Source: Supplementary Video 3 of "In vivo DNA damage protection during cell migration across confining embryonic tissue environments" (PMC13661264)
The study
The authors film neural crest cells in living zebrafish embryos at several positions along the head-to-tail axis, and ask how the cells and their nuclei cope with the tissue spaces they travel through.

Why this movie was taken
It is the mid trunk example (about somites 7-12) in a set that also covers cranial, anterior trunk and posterior trunk. The embryo is an unperturbed sox10:mG reporter, mounted laterally and filmed from 18 hours post fertilization onwards. Neural crest cells carry a nuclear marker (grey/white) and a membrane marker (magenta); injected fluorescent dextran (cyan) fills the extracellular space. Left panel: overlay of all three. Right panel: nuclei alone, same field. Maximum projection, spinning disc confocal. Anterior left, dorsal up; the field includes two somites, and the premigratory region is dorsal. Printed clock (hh:mm:ss) runs 00:00:00 to 07:00:00, about 3 min per frame. Scale bar 20 µm.

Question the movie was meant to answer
Where do the neural crest cells go over time, and what do their nuclei look like in the different regions?

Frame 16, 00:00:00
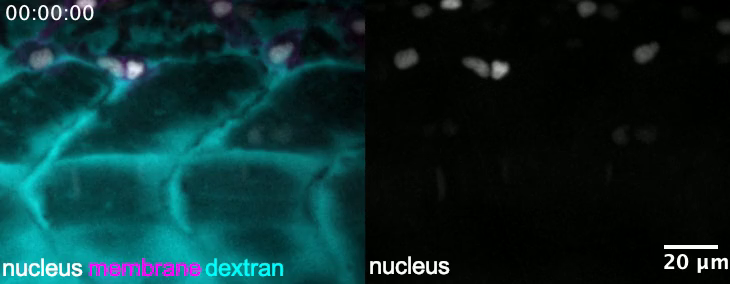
Neural crest cells arise along the dorsal neural tube, undergo an epithelial-to-mesenchymal transition, and go on to form sensory and sympathetic neurons, glia and pigment cells. In the zebrafish trunk, early migrants are known to move ventrally along the medial path, between somite and neural tube then notochord, often in single file behind a leader. The nucleus is a cell's largest and stiffest organelle, so a gap narrower than it should force it to deform or hold the cell back. The movie can test this because the dextran maps the fluid-filled space while sox10:mG reports the nuclei and membranes of the crest cells.

At this point the crest is at or near the start of migration. Its bright nuclei all lie in the premigratory region or along the dorsal edge of the somites, several of them near the dorsal ends of the somite boundaries. Dextran marks those boundaries and a horizontal interface, probably the dorsal edge of the notochord, but the somite tissue excludes it, so open space ventrally looks scarce. Most nuclei are smooth ovals about 8–9 µm long. One touching pair differs, with an elongated nucleus beside a compact, brighter one; they may be squeezed neighbours or recent sisters, and one frame cannot say which. The faint nuclei farther ventrally are of uncertain identity.

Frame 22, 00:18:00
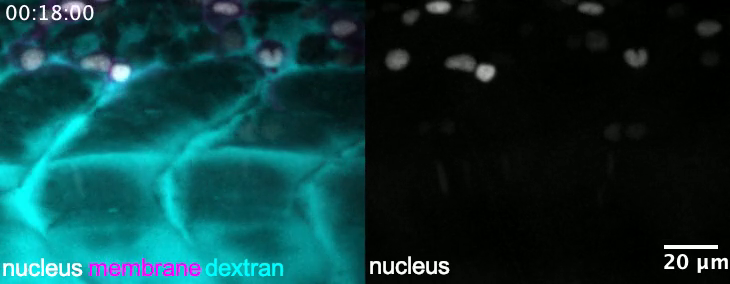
Two neural crest cells at the dorsal ends of the somite boundaries are starting to explore ventrally, while their nuclei hardly advance. Below the compact, bright nucleus, membrane signal extends into the dextran-filled top of the boundary cleft from about 6 min. At the next boundary, a fainter membrane process reaches ventrally by 15–18 min. These are probably actin-driven protrusions probing for a path, with the nucleus following later. Much of the nuclei's anterior shift is shared by the somites, so it is largely tissue drift; the compact nucleus sinks only about 1 µm.

Nuclear shape changes faster than position. The second cell's nucleus goes from oval to deeply notched, with the notch on its dorsal side, away from the protrusion. Local pressure, cytoskeletal pulling or early preparation for division could all do this; the nucleus is not visibly inside a narrow gap. The compact nucleus rounds up while its neighbour stays elongated, so the pair's relationship remains unresolved. Another crest cell appears dorsal to the notched one.

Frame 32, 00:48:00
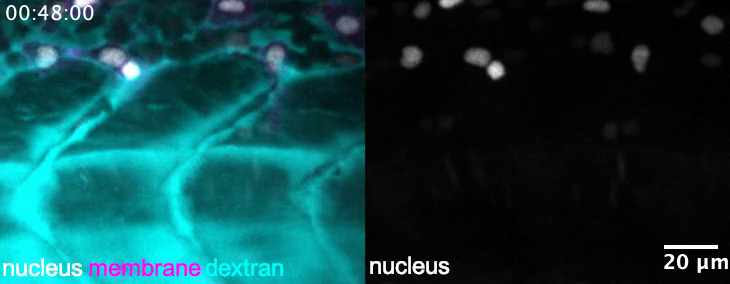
The second neural crest cell is lining its nucleus up with its ventral protrusion. The nucleus stays notched dorsally and tapers ventrally until about 24 min, then narrows and turns. From 39 min it is upright, roughly 9 by 5.5 µm, with a slimmer ventral lobe. It has not divided, which weakens the idea of preparation for division. The membrane process now reaches about 20 µm ventrally, heading straight down while the somite boundary slants away. That fits a medial path beneath the somite, though the projection hides depth. Probably cytoskeletal forces draw the nucleus toward the protrusion while the narrow entrance shapes its leading lobe; its ventral tip gains only about 2 µm.

The compact nucleus stays at the top of its cleft, its posterior shift largely shared with its neighbours, so probing has not yet become entry. Its touching partner becomes less elongated. Dextran-free strands change within the clefts, but without clear membrane signal they cannot be assigned to crest cells.

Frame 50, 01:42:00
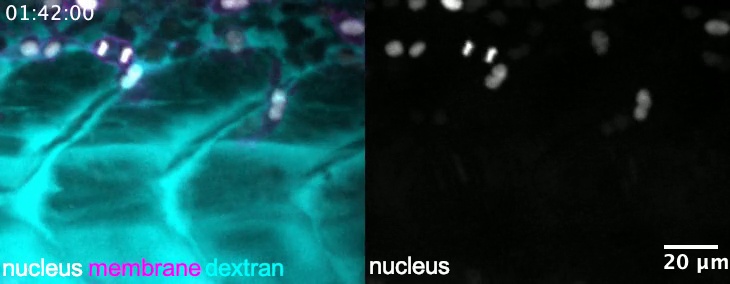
The second neural crest cell has begun true ventral migration, carrying its nucleus about 17 µm beneath the somite along the path its protrusion had laid out. Its nucleus creeps until 01:15, jumps roughly 6 µm by 01:24, then continues more slowly. Meanwhile it changes from a body with a slim ventral tip to uneven lobes, then to two lobes joined by a waist at 01:42. This fits a deformable nucleus being pulled or pushed through tight tissue, though the projection cannot show the gap itself. Membrane signal ahead of it reaches the presumed notochord edge, while a process trails dorsally.

Two cells that stay dorsal divide meanwhile. The anterior crest cell condenses its chromosomes by 01:06, has a plate by 01:12 and separates daughters by 01:18. The compact nucleus's partner becomes lobed, then holds a metaphase figure from about 01:33 and reaches anaphase at 01:42, so lobing alone does not prove confinement. The compact nucleus also lengthens into two lobes but advances only 2–3 µm, while faint membrane signal appears ventrally beneath the somite.

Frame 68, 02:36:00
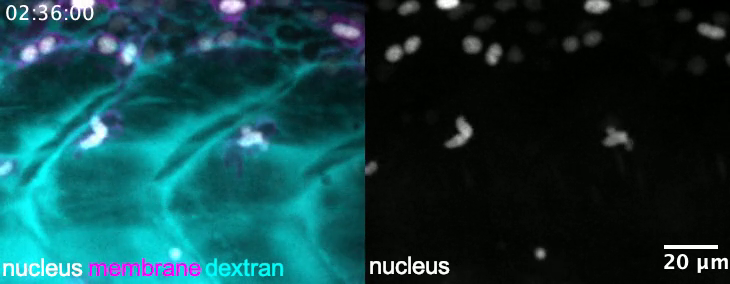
Two neural crest cells are now moving along the medial path, and their nuclei deform most deep beneath the somites. The compact nucleus finally enters, after its cell's membrane process has reached the presumed notochord edge by 02:00. It rounds up at 02:09, pushes out a narrow ventral tongue from 02:12, then jumps about 13 µm between 02:21 and 02:27, folding into a V and then a crescent. The nucleus ahead, at the next boundary, also briefly rounds, then tapers, becomes beaded and ends irregularly branched near the notochord edge, with membrane signal beyond it. Probably protrusions pull soft parts of the nucleus into tight gaps while bulkier parts lag. Mitosis fits poorly, since no plate or separation follows; early nuclear fragmentation is not excluded.

Dorsally, the partner's division finishes, and a crest cell above the next somite divides between 01:51 and 02:09. Daughters are mostly smooth ovals, though the one nearest the entrance becomes notched from 02:27 and may follow next. Another nucleus appears ventrally at the anterior edge.

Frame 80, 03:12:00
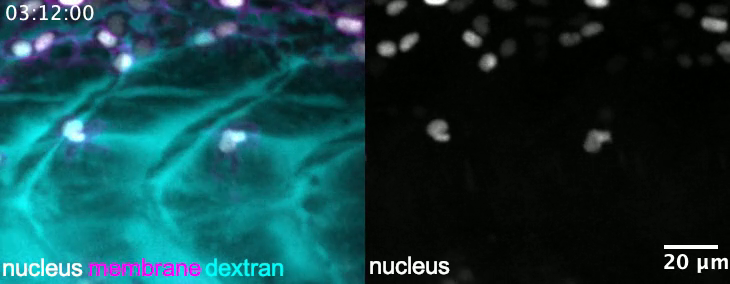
The two migrating neural crest cells have paused at the presumed notochord edge, where their nuclei recover from severe deformation. In the anterior cell, the nucleus swells first as a small lobe at the dextran-rich somite boundary, and most of it gathers there by 02:48. It is nearly round by 03:00, then pushes a lobe back toward the membrane signal beneath the somite by 03:12. Probably it is squeezed through a constriction into roomier space, then pulled again. The posterior cell's nucleus stretches along the edge to about 15 µm, then gathers into a compact, bilobed body, while thin processes persist ventrally. This recovery argues against the fragmentation I left open; neither nucleus forms a mitotic plate.

At the anterior entrance, the notched daughter nucleus rounds up, then drops about 5 µm relative to its neighbours after 03:00, following the first cell toward the cleft. A faint, unidentified dorsal nucleus near the posterior edge divides, with a plate at 02:48 and separated chromosomes at 02:54.

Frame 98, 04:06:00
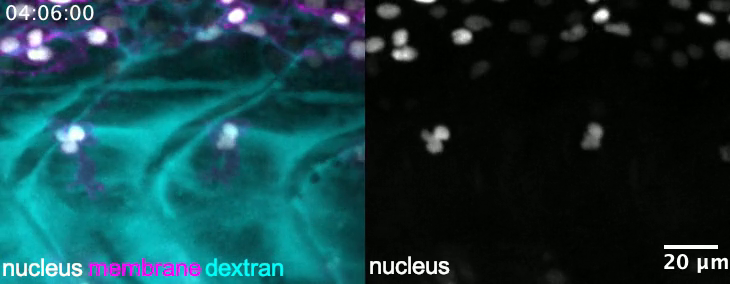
The two leading neural crest cells keep their nuclei at the presumed notochord edge but probe further ventrally. The anterior nucleus fills out from a C shape into a smooth oval by 03:30. From about 03:30 its cell sends a thin process downward, about 20 µm long by 04:06; the nucleus buds a ventral lobe just afterwards, by 03:36, and becomes three-lobed. Protrusive pulling, local compression or both could drive this; the lobe is not exactly aligned with the process, and the main body hardly advances. It shows that recovery is reversible and repeated. The posterior nucleus stays bilobed and turns upright above its own ventral process.

The notched daughter has not followed. It hesitates at the cleft until 03:39, backs out by 03:42, stretches into a thin dumbbell about 15 µm long at 04:00, and compacts among the anterior dorsal nuclei by 04:06. So nearness to the entrance does not commit a cell, and nuclei can deform severely without entering the medial path. A fainter nucleus of uncertain identity settles in the cleft instead. Near the posterior edge, a dorsal cell divides, with a plate by 03:51 and separated chromosomes at 03:54.

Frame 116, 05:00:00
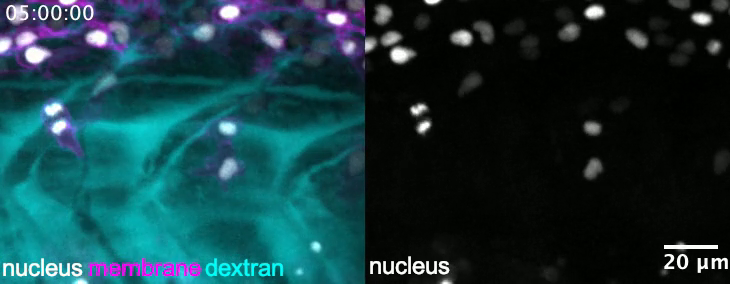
Both leading neural crest cells divide on the medial path. The posterior nucleus loses its lobes by 04:24, forms a plate by 04:33 and has separated chromosomes by 04:39. The upright plate gives rise to daughters stacked dorsoventrally, suggesting that the spindle turned within minutes. One daughter stays at the presumed notochord edge; the other lies about 15 µm ventrally, where the process had reached, so division itself probably helped carry a nucleus forward.

The anterior nucleus stays lobed until 04:33, while shifting about 8 µm back toward the dextran-rich somite boundary. It rounds by 04:42, condenses by 04:48, has a plate at 04:57 and separates by 05:00, while its cell keeps a shortened ventral process. In other zebrafish embryos, trunk leaders typically stall before mitosis (PMC4893160) and mostly divide at the neural tube–notochord boundary (PMC9129880), so the long pause here may be premitotic as well as mechanical. Severe deformation has not blocked division; DNA damage cannot be judged.

Faint nuclei, probably followers, descend behind both. The anterior one tapers and sinks about 5 µm into the cleft. The posterior one drops about 18 µm between 04:06 and 04:39, stretching thin at 04:15 and into a dumbbell at 04:30.

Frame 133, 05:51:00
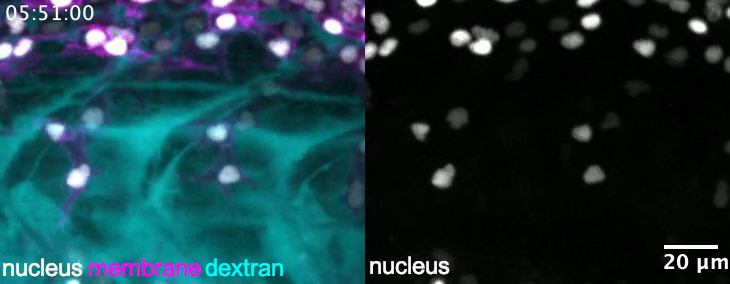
The trunk crest is building a chain on the medial path, as freshly divided daughters spread apart and a follower catches up. The anterior cell's ventral daughter leads: its process lengthens first, its nucleus becomes two-lobed with a waist by 05:18, is drawn out to about 13 µm at 05:21 and has jumped roughly 10 µm by 05:24. It remains lobed through 05:42, then becomes more compact. Its sister settles about 7 µm ventrally, near the presumed notochord edge, with membrane signal spanning the gap. Known leader behaviour is similar: the front daughter usually becomes the new leader (PMC4893160).

The faint follower drops about 9 µm by 05:03, stretches into a 15 µm dumbbell at 05:09, then rounds near the same edge without dividing. Repeated there, this favours a local constriction, though a shared pulling mechanism could contribute; its faint membrane outline supports crest identity. The posterior daughters hold position with processes extended. Above them another faint nucleus leaves the dorsal region from 05:36, bending into a crescent as it descends.

Dorsally, the nucleus that had backed away from the anterior entrance returns: it extends a narrow tip posteriorly and twice jumps about 15 µm, stretching to 16–18 µm at 05:21 and 05:48, before rounding up near the entrance by 05:51. Retreat is therefore not final, and marked deformation is not exclusive to the medial path.

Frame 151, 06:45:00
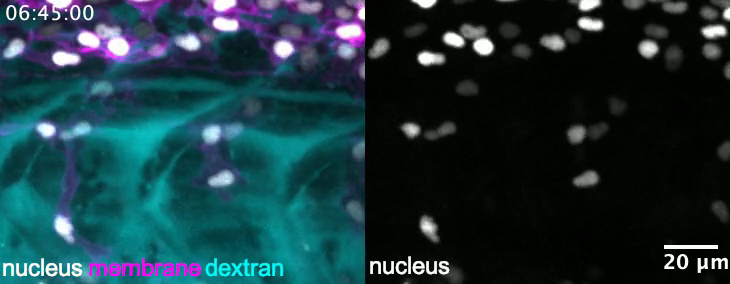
The anterior chain's leader advances by extending first and moving its nucleus later. Its process lengthens and bends posteriorly by 06:18, while the nucleus becomes notched, then draws out a narrow ventral tongue by 06:27. After creeping until 06:36, the nucleus is stretched to about 14 µm at 06:42, completes a jump of about 15 µm by 06:45 and compacts. Probably pulling strains the nucleus until resistance gives way, though pushing from behind could add force. A long membrane strand still spans the gap to the cells at the presumed notochord edge, where its sister stays.

Beside that sister, the follower's nucleus stretches along the edge into a dumbbell by 06:36, recalling the earlier nuclei deformed here. Another faint nucleus enters the cleft above, drawn into a thin strand about 15 µm long at 05:57 and bent into a V at 06:00; it is oval again by 06:12, then stalls. Nuclei therefore deform at the dorsal entry as well as deeper. The posterior daughters hold position as faint nuclei approach from above, so the two chains advance independently.

Dorsally, a crest cell sends a broad protrusion ventrally, retracts it by 06:27, then shifts its lobed nucleus about 12 µm posteriorly: probing without medial entry.

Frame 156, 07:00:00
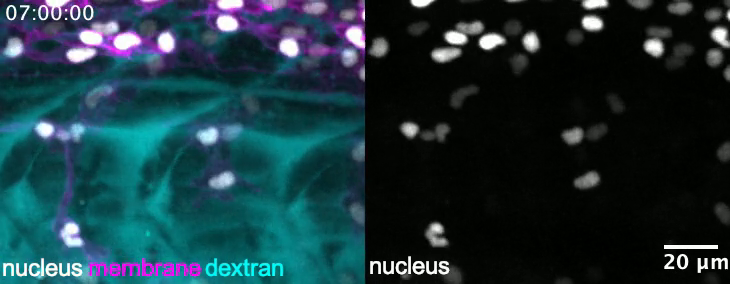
The anterior chain is still advancing at the end of the movie, and its nuclei deform again at different depths along the medial path. The leader's nucleus gains only about 3 µm after its jump, but becomes notched by 06:48 and splits into two lobes around a deep cleft by 06:51. It ends hooked, so its compaction was brief. Further up, the stalled faint nucleus stays oval until 06:51, tapers by 06:54, then pushes a narrow ventral tongue forward and bends into a sausage about 13 µm long, its bulk shifting into the ventral end. This probably reflects passage through a constriction, though pulling alone could bend it. The follower's posterior lobe reshapes while the anterior lobe hardly changes; together they carry about as much nuclear signal as the single body did before it stretched, so this is probably still one nucleus drawn out across a thin waist.

The posterior chain barely advances. Dorsally, a bright nucleus jumps about 9 µm anteriorly by 06:51, stretching to 12 µm, while a fainter one beneath it descends about 4 µm. Most dorsal nuclei remain smooth, so deformation is commonest, but not exclusive, on the medial path; it has prevented neither migration nor division.

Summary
Trunk neural crest cells leave the premigratory region one at a time: a membrane process explores first, and the nucleus follows, often in sudden jumps. At 00:00 the bright nuclei sit dorsally. One cell carries its nucleus beneath a somite by 01:42, and its anterior counterpart enters by 02:27. Both nuclei become multilobed or branched, reach the presumed notochord edge and partly recover by 03:12. Both cells then divide on the path (04:39 and about 05:00), each leaving one daughter near that edge and one farther ventrally. Fainter nuclei, probably followers, descend behind them, stretching as they go (04:30, 05:09, 05:57). By 07:00 the anterior leader's nucleus lies about 40 µm beyond the edge, hooked and joined by a membrane strand to cells behind, while the posterior chain has nearly stalled. Most crest cells stay dorsal and several divide there; one reached the entrance, backed away at 03:42 and returned beside it by 05:51. Probably protrusions pull a soft nucleus through tight tissue, with pauses where resistance changes or before mitosis.

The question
Partly answered. The route is clear: from the dorsal premigratory region, a few cells enter near the dorsal ends of the somite boundaries and form two separate streams on the medial path (01:42, 03:12, 05:51, 07:00). Beyond the presumed notochord edge each stream runs roughly midway between boundaries, matching the known mid-segmental streams (PMC3548841). Dorsal nuclei are mostly smooth ovals (00:00, 07:00), but some notch, lobe or stretch to 15–18 µm while moving along the dorsal edge (04:00, 05:21, 05:48). Nuclei on the path repeatedly become waisted, V-shaped, branched or hooked (01:42, 02:27–02:36, 06:51–07:00), then round up again (03:00, 03:30). Indented outlines made up about a quarter of nuclear outlines on the path but under a tenth dorsally, counting the same few cells repeatedly, so deformation is strongest there but reversible. The cause is less certain: the projection hides depth, dextran does not resolve the gaps around each nucleus, and only a few cells entered. Other axial levels cannot be compared here.

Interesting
1. Both lead cells divide on the path after severe nuclear deformation, and a daughter ends up farther ventrally. Elsewhere, zebrafish leaders usually divide while migrating, at the neural tube–notochord boundary (PMC9129880), and the front daughter leads (PMC4893160), so this looks like normal leader behaviour that deformation does not block. Whether division helps extend the chain is speculative. Block mitosis in single leaders and measure chain advance; a DNA-damage reporter would test the cost of deformation.

2. Nuclei often creep, then jump about 6–16 µm within about 9 minutes, usually stretched in transit; on the path, the process is already extended. Dorsal nuclei jump too. This suggests stored tension released as resistance yields. The jumps are clear, the mechanism is not. Image actomyosin faster in three dimensions, cut the process by laser, or alter lamin A/C levels.

3. Several nuclei deform near the presumed notochord edge, suggesting a fixed bottleneck. I am moderately confident of the repetition, but nuclei also stretch higher up, and the leaders' long pause there could be the stall that usually precedes leader mitosis. Label basement membrane and notochord, map gap width in three dimensions, and test whether locally widening the gap reduces deformation.

